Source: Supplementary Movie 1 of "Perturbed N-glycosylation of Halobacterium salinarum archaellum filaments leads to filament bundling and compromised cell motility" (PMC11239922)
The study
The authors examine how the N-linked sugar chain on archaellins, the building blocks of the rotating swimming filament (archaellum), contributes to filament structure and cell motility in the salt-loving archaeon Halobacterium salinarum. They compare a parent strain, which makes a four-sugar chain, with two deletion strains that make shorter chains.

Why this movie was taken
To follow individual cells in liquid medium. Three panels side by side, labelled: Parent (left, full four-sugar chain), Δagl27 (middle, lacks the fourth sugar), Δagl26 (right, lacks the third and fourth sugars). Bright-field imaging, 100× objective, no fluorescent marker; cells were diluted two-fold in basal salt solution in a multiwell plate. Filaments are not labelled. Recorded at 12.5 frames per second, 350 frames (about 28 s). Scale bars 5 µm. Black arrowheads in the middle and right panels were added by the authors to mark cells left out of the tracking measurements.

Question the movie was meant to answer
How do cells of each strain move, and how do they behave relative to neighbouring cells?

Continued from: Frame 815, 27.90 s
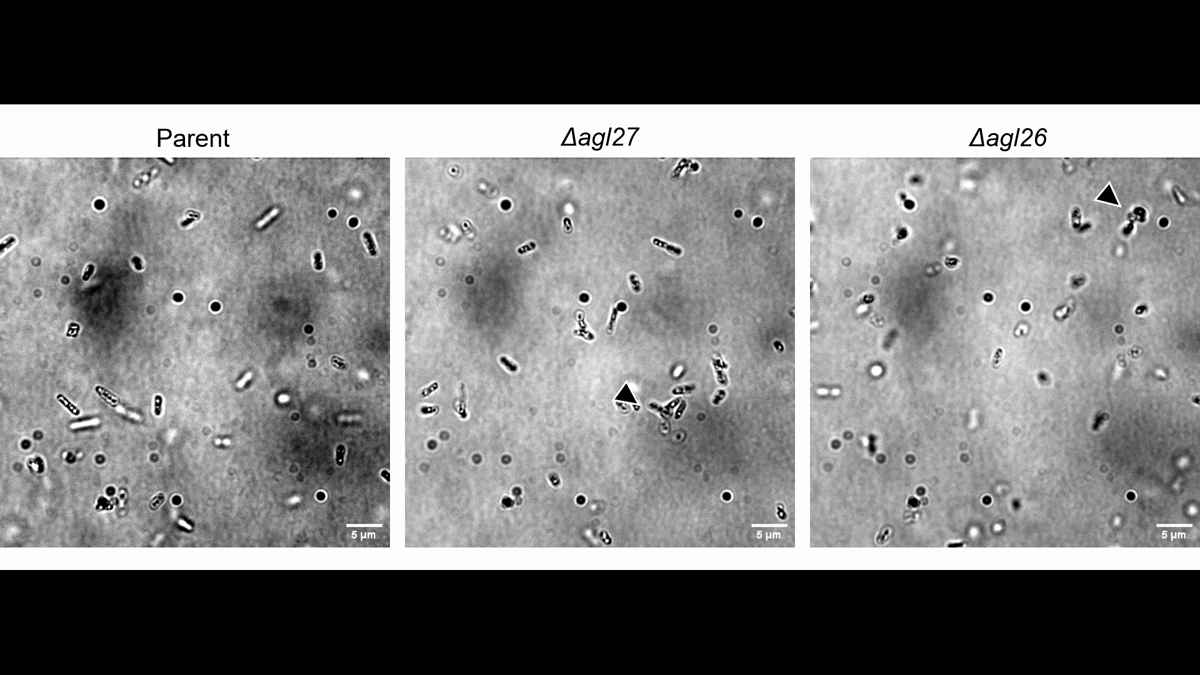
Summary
*H. salinarum* swims by rotating archaella, whose subunits carry sugar chains. From other work, an ATP-driven motor at the cell pole turns these filaments. They are invisible here, so thrust must be inferred from body movement. Swimming parent cells moved at about 3 µm/s on unrelated headings from the first seconds to 27.9 s, often wobbling, while many others drifted or turned nearly in place. They repeatedly met and parted: three touching rods dispersed between 6.5 and 8.5 s, a V-shaped pair that looked hinged at 10.3 s came apart for good by about 14 s, a parallel pair separated by 20.0 s, and a pair that met at 22.5 s parted about three quarters of a second later.

Δagl27 was mixed. Three cells swam nearly 5 µm each in the first 1.85 s, and one rod covered about 19 µm on a nearly straight path between 6 and 15 s, while others stayed put. Some cells left clusters (13.4, 15.3 and 21.5 s), but the bent pair and the core of the arrowed group persisted. Most Δagl26 singles tilted or drifted within 1-2 µm per interval. Their arrowed group released one small cell at about 11-12 s, which then hovered within a few micrometres, but its core rearranged without dispersing for 28 s.

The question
The movie answers partly. Movement is clearest and lies in the fast minority: tracked cells exceeded 2 µm/s for about 19% of the time in the parent, 8% in Δagl27 and under 1% in Δagl26. Neighbour behaviour also differs: most parent encounters are brief, whereas groups in both mutants outlast the movie, with single cells leaving in each. Both mutants had groups at the first frame, so their formation was not seen. Focal depth makes many contacts uncertain. The movie shows one field per strain and cannot show whether shorter sugars weaken filaments, entangle them or make surfaces sticky, nor whether cohesion causes poor swimming. From other work, loss of the last one or two sugars bundles archaella and lowers motility, whereas loss of the sulfates alone does not bundle them and has little effect on motility (PMC11980604). Blocking this sugar pathway also lowers archaellin levels and makes the S-layer easier to digest (PMC8674786), so fewer filaments or an altered surface could contribute.

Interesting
First, most Δagl26 singles behave like unpropelled, free particles. Their spread grows in proportion to time from 0.24 to 4 s, about 0.15 µm²/s after removing a slow common drift of 0.2 µm/s, close to what a passive rod this size should do in concentrated brine, and successive steps keep no heading. Parent and Δagl27 steps keep their heading over about a second. Tethering therefore cannot explain most of these cells, although a few do stay fixed. In contrast, one straight Δagl27 rod above the central cluster holds its place and angle within a few degrees for 28 s and is probably stuck to the glass. Motor-dead controls and labelled filaments would show whether Δagl26 motors turn at all or turn a bundle that gives no thrust.

Second, mutant groups stretch, fold and tighten without dispersing (Δagl27 at 10.3-11.9 s and 25.3-26.4 s; Δagl26's neighbouring pair at 18.2-21.5 s). This suggests flexible links, perhaps tangled archaella; I am moderately sure. Shearing off filaments, deleting archaellins or electron microscopy of intact groups could distinguish filament links from S-layer adhesion.

Third, triangular or squarish parent cells swim at about 3 µm/s while flipping outline, so an irregular body need not prevent fast swimming. Rolling is likely but not proven; faster three-dimensional imaging with labelled archaella could relate body rotation to thrust.

